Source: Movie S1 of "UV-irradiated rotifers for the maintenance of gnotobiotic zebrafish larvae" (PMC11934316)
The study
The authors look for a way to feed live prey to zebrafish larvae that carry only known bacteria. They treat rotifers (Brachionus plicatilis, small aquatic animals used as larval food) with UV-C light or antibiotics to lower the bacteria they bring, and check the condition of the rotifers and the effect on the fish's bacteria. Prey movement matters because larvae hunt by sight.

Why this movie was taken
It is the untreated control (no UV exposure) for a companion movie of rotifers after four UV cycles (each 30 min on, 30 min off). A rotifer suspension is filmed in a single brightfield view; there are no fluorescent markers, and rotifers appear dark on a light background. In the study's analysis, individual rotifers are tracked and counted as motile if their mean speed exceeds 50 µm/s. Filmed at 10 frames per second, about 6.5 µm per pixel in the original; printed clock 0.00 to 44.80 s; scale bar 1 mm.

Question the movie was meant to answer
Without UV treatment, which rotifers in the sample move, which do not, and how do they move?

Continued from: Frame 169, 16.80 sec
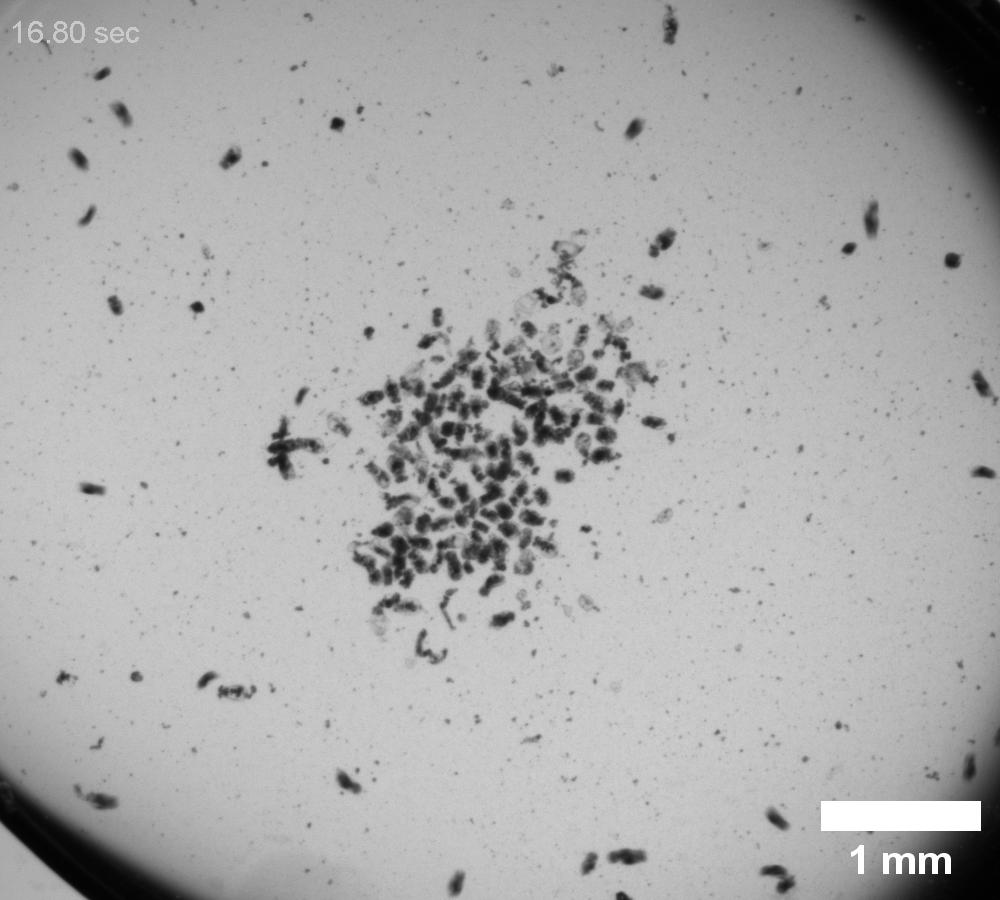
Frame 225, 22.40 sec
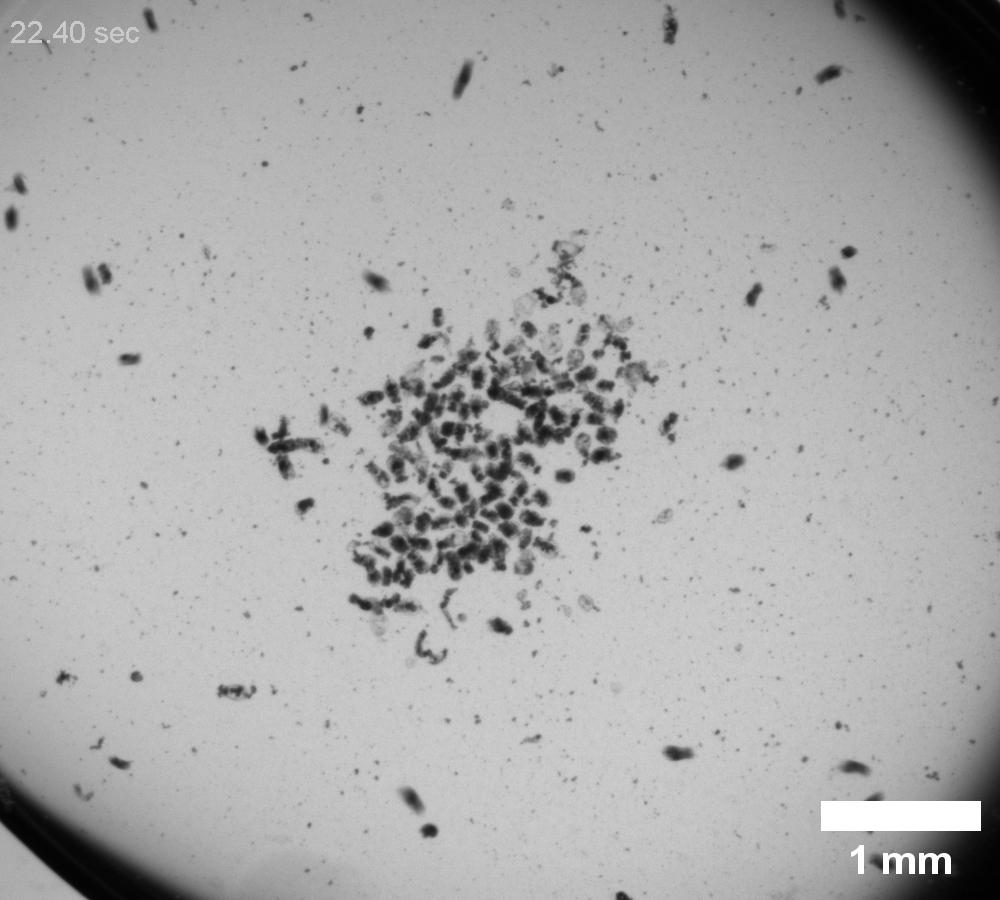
Among the untreated rotifers, slow swimming now looks like a lasting state in some live animals. The soft-outlined one at the upper left keeps creeping at about 0.03 mm/s. A faster swimmer reaches its side near 22 s, but its distinctive segmented outline can be followed beside the visitor, so it is one individual, now below the cutoff for more than 10 s. Weak ciliary thrust or feeding while barely advancing could each explain it.

The animal that had merged with the underside of the cross-shaped cluster comes out at its lower left and curves round below at about 0.06 to 0.1 mm/s. It follows nearly the same loop as before, about 0.3 mm across, so it is circling, not settled.

Compact shape remains unreliable: a dark, round body in the upper left lengthens within a second and leaves at about 0.3 mm/s.

The animal below the heap completes nearly another full turn, and the one just right of it about two thirds of one, both counterclockwise; an unbroken turn rules out a substitution. The far-right round body still turns in place, and the pale loricae do not travel.

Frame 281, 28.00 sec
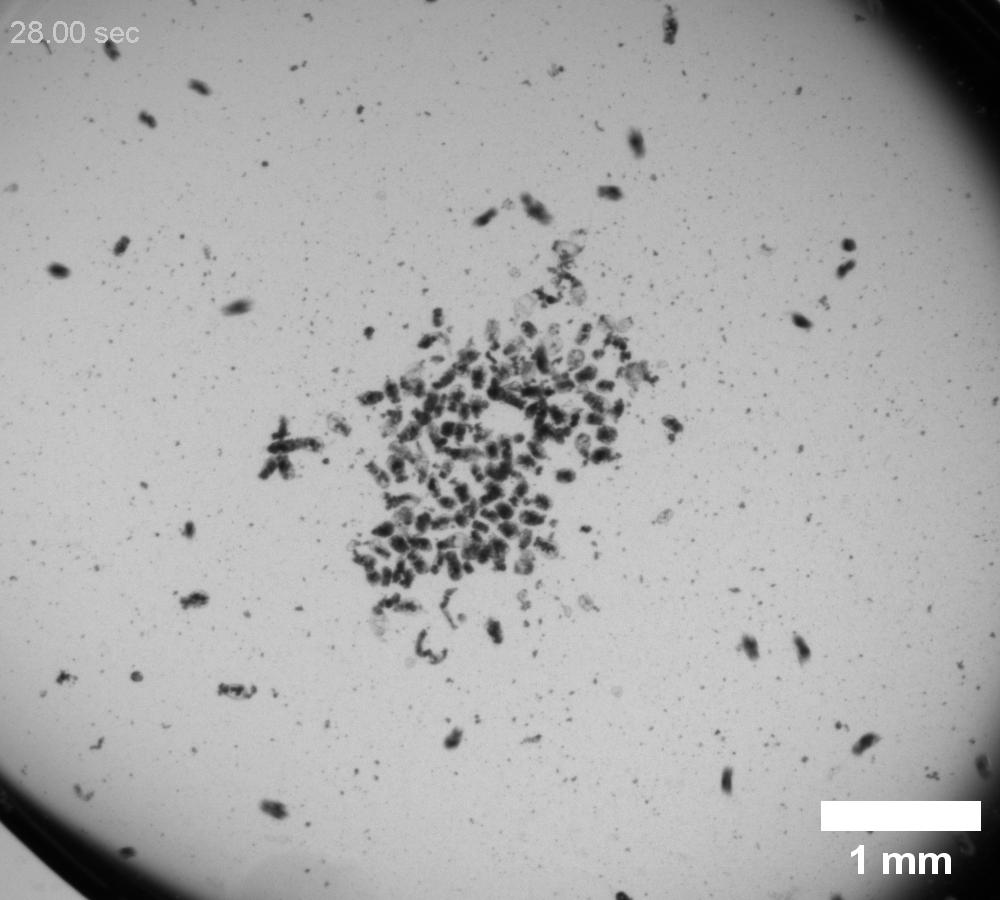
The soft-outlined rotifer in the upper left continues its slow state. After the faster visitor leaves, it creeps about 0.2 mm in 5.6 s, near 0.04 mm/s, and almost stops over the last two seconds while holding its tilt. Other swimmers pass nearby on different courses, so shared drift is unlikely; weak thrust or feeding while nearly hovering remain possible.

The slow, lumpy swimmer that crossed below the heap leaves its lower left edge on an almost straight path at a steady 0.2 mm/s. An egg load or attached debris might slow it, but its outline cannot tell. A smaller swimmer slows and turns compact on approach, comes right beside it, then moves off, leaving its course almost unchanged.

The circling animal below the cross-shaped cluster again moves up against the cluster, passes along its underside and reappears as its lower left arm. That arm is a visitor on its loop, not a settled member.

The heap does change in one place: the spinning tailed body moves out of the central gap toward the heap's right side, so the gap looks emptier. The animal below the heap makes most of another turn in place, and the far-right round body also turns without travelling.

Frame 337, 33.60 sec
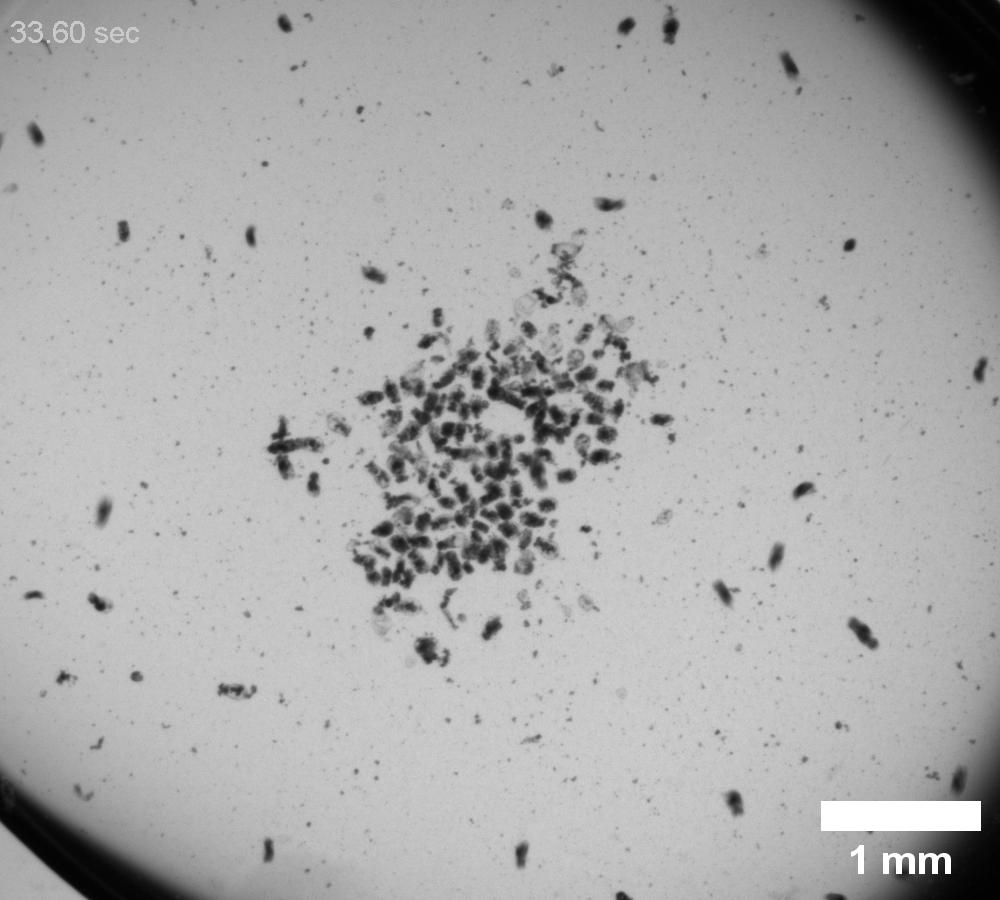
Untreated rotifers switch between swimming and staying put. One swims at about 0.4 mm/s to the hooked debris below the heap, then barely moves for roughly the last second. It may have gripped with its foot or begun grazing; hovering above the debris is also possible. The circling animal at the cross-shaped cluster leaves its lower left side and curves beneath it at about 0.1 mm/s, on the same counterclockwise loop as before. A repeated loop of one size suggests persistently lopsided thrust, though attraction to the clump could also keep it near.

Near the lower right well edge, a large animal keeps a steady course at about 0.2 to 0.3 mm/s with small lobes trailing behind it. *Brachionus* females carry eggs at the rear, so these are probably eggs, though debris could look alike. The lumpy animal left of the heap slows to about 0.1 mm/s.

Right of the heap, the body turns more than half way round beside a fixed speck. Its loop lies to one side of the speck and not around it, so a tether there is unproven. The animal below the heap keeps turning the same way. In the upper left, the slow rotifer nearly stops, at about 0.015 mm/s, but turns upright.

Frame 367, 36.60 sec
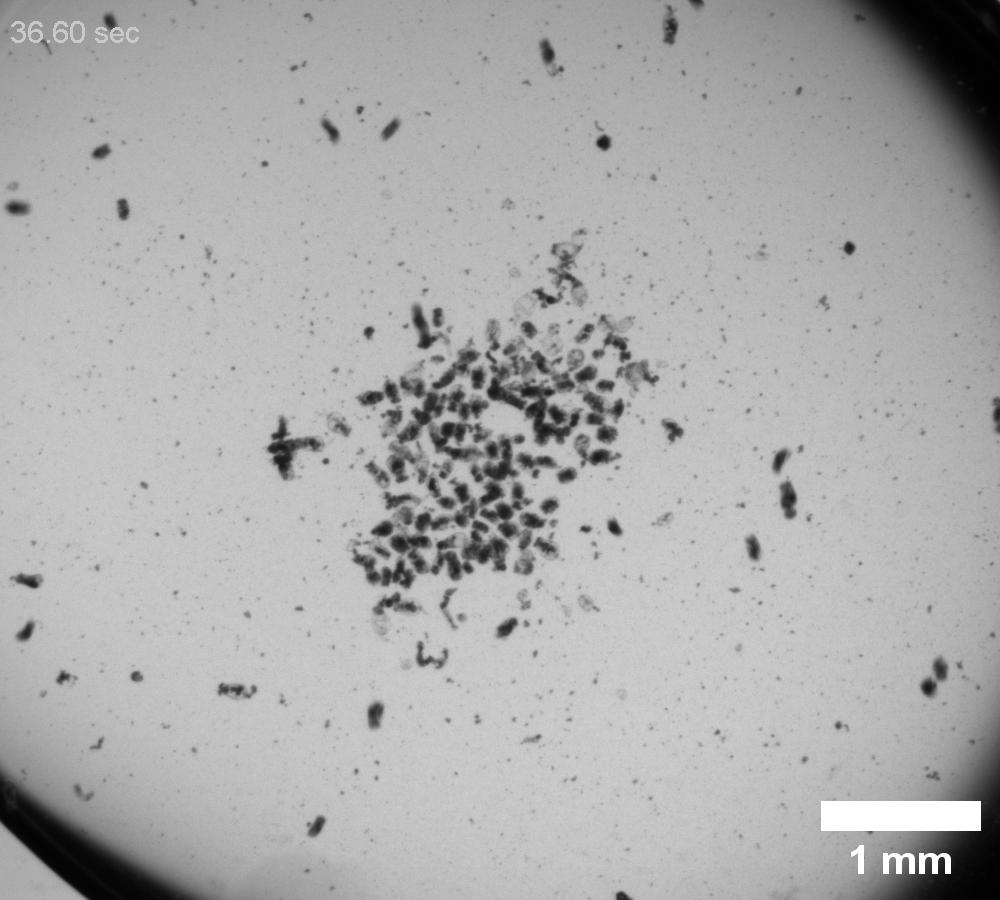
Stopping at debris is reversible in these untreated rotifers. The visitor to the hooked debris stays until about 35.1 s, more than 2 s in all, then leaves at about 0.4 mm/s; the debris remains where it was. A brief foot grip or grazing fits, though hovering remains possible.

The large animal with trailing lobes swims about 0.95 mm along a gentle curve at a fairly steady 0.3 mm/s. It keeps the lobes at its rear even when another swimmer crosses or touches it, so eggs remain likelier than loose debris, and the load does not immobilize it.

In the upper left, the slow rotifer now creeps steadily along its new upright axis at nearly 0.05 mm/s, close to the cutoff. Travel following the turn favours weak thrust of its own over drift. The circling animal at the cross-shaped cluster completes another loop and merges again with its underside.

The animal below the heap and the one right of it keep turning counterclockwise, while the far-right round body turns without travelling and most of the heap barely shifts.

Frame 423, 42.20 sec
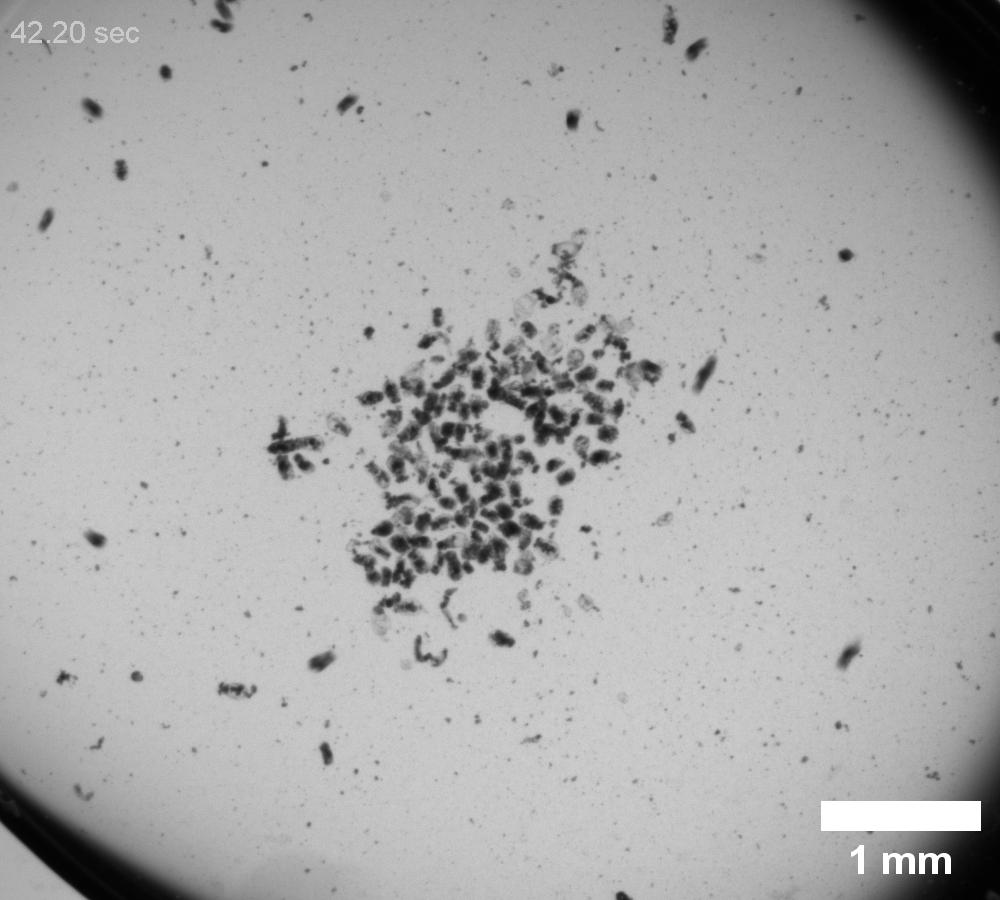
Untreated rotifers sustain their different swimming modes, so these are not just momentary differences in speed. One swimmer leaves the heap's upper left, arcs over its top and descends along its right side. It covers nearly 3 mm at about 0.5 mm/s without a visible stop, a run that needs sustained ciliary thrust with steady steering. The large animal with trailing lobes also continues for nearly 2 mm at 0.3 to 0.4 mm/s, which further argues that its probable egg load does not disable it.

In the upper left, the slow rotifer holds its upright axis and creeps about 0.24 mm, near 0.04 mm/s. This steady progress favours weak thrust, yet keeps a live animal below the cutoff.

The animal circling at the cross-shaped cluster comes out beneath it once more and curls round at up to about 0.1 mm/s, staying on its usual loop.

Right of the heap, the turning animal stops for about 2.5 s, stretched out with its narrow end at the speck, as if held there by its foot. A swimmer then passes across or against it at about 41 s, and it resumes its counterclockwise turn. The animal below the heap still turns; so does the far-right round body.

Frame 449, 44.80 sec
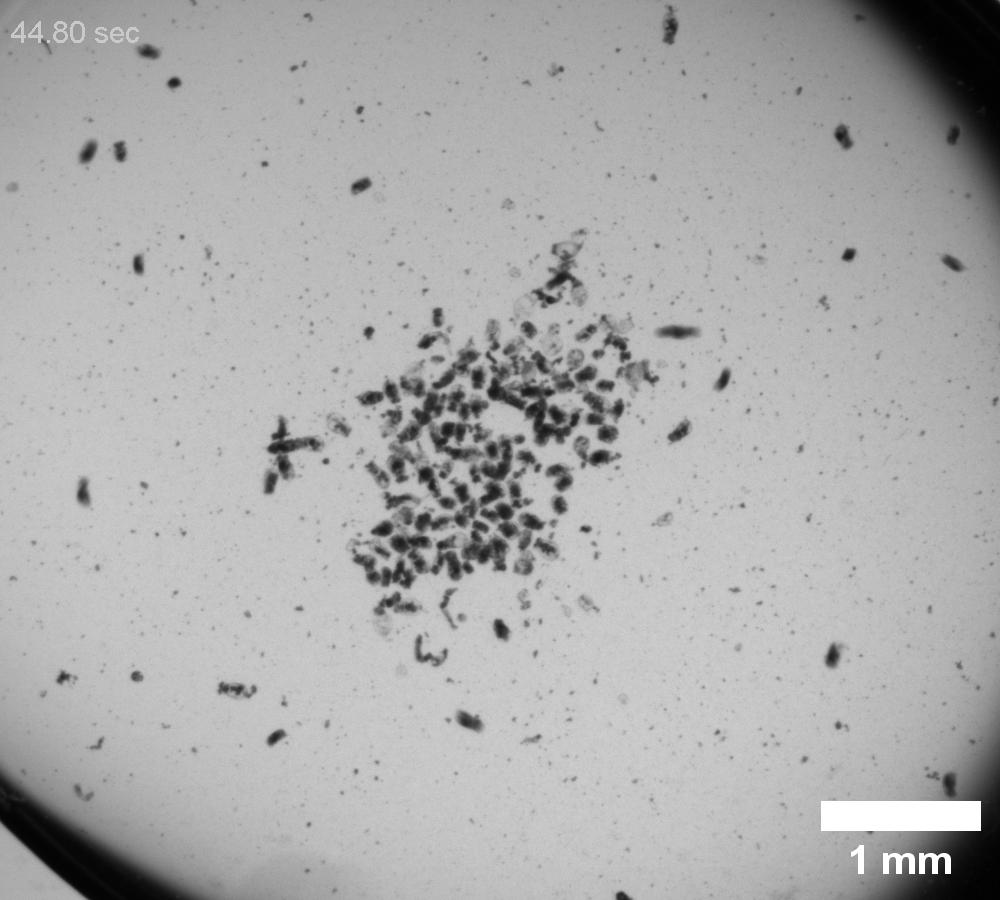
Untreated rotifers can swim hard yet get nowhere. To the lower right of the heap, one completes a loop roughly 0.4 mm across in 2.6 s. It travels about 1.1 mm at 0.4 mm/s but ends less than 0.1 mm from its start. Such sustained turning, probably from uneven ciliary thrust or a bent body or foot, counts as motile only if speed is measured along the path.

Debris does not always stop a swimmer, nor does the same animal treat it alike each time: the rotifer that had paused at the hooked debris returns from a wide loop about 8 s after leaving and bends sharply round it at 0.4 to 0.5 mm/s without pausing.

The upper-left animal still creeps upright near 0.04 mm/s, and the animal circling at the cross-shaped cluster moves round to its lower left. The two animals near the heap turn counterclockwise again, and the far-right round body clockwise, with little travel.

Most heap bodies and the pale loricae never visibly travelled. This baseline thus mixes fast swimmers, slow or circling live animals, empty shells and bodies whose viability stillness alone cannot settle.

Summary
Each rotifer swims with the beating cilia of its corona, and body and foot probably help it steer or hold on. From 0 s this untreated sample held a few dozen dispersed animals around a dense heap. By 4.3 s the dispersed animals were relocating in different directions past fixed debris, so they swam under their own power, mostly at 0.3 to 0.5 mm/s along their paths. From 5.8 s they turned either by steering continuously or by pausing, becoming compact and leaving on a new heading; several looped repeatedly. One stopped at debris for over 2 s until about 35.1 s, then returned at about 43 s and passed without stopping. A lumpy animal crossed nearly the whole view at 0.1 to 0.2 mm/s. One upper-left animal, the same individual throughout, slowed from about 0.06 to near 0.04 mm/s. Others circled in place: one below the heap made nearly seven counterclockwise turns, one right of it about five, one spun in the heap's central gap, and one looped beneath the cross-shaped cluster. Pale loricae stayed put.

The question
The movie answers this partly. Most dispersed rotifers are motile: their positions differ throughout, and their paths are arcs, loops, nearly straight runs, pauses and reversals. Most heap bodies and the pale loricae do not travel. Between these groups lie animals creeping near the 50 µm/s cutoff and live animals that turn almost on the spot, including the far-right round body, which rotates clockwise about every 3 s. The movie cannot show which still heap bodies are dead, resting or attached. Crossings can blur identities, and vertical swimming is hidden, so I cannot give an exact motile fraction.

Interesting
1. The animals below and right of the heap turn steadily one way, once in about 6.5 and 9 s, on loops under 0.1 mm wide that shift 0.15 to 0.2 mm by the end. Their bodies move at only about 0.03 to 0.05 mm/s, so a cutoff could miss them. I am sure they are alive, unsure why they circle. Shifting centres argue against a fixed anchor, although the right one paused near 38 to 41 s with its narrow end at a speck, as if gripping it. One-sided ciliary thrust is another guess; in toxicant-exposed *Brachionus*, small repeated circles have been linked to failing motility [PMC12473341]. Higher magnification of foot and cilia would separate these.

2. One animal averages about 0.04 mm/s for all 44.8 s, despite fast neighbours, one of which knocked it back about 0.1 mm near 10 s. Weak thrust, feeding or age could explain it. The slow state is well supported; the cause is a guess. Beat-frequency imaging and fluorescent food beads would test it.

3. The heap is not wholly inert. Its central gap clears by about 28 s because one spinning, tailed member moves out to the heap's right side, roughly 0.45 mm in all. Small shifts of neighbours there could be pushes or their own movement. A vital stain plus filming after gentle dispersal would show how many others are alive.

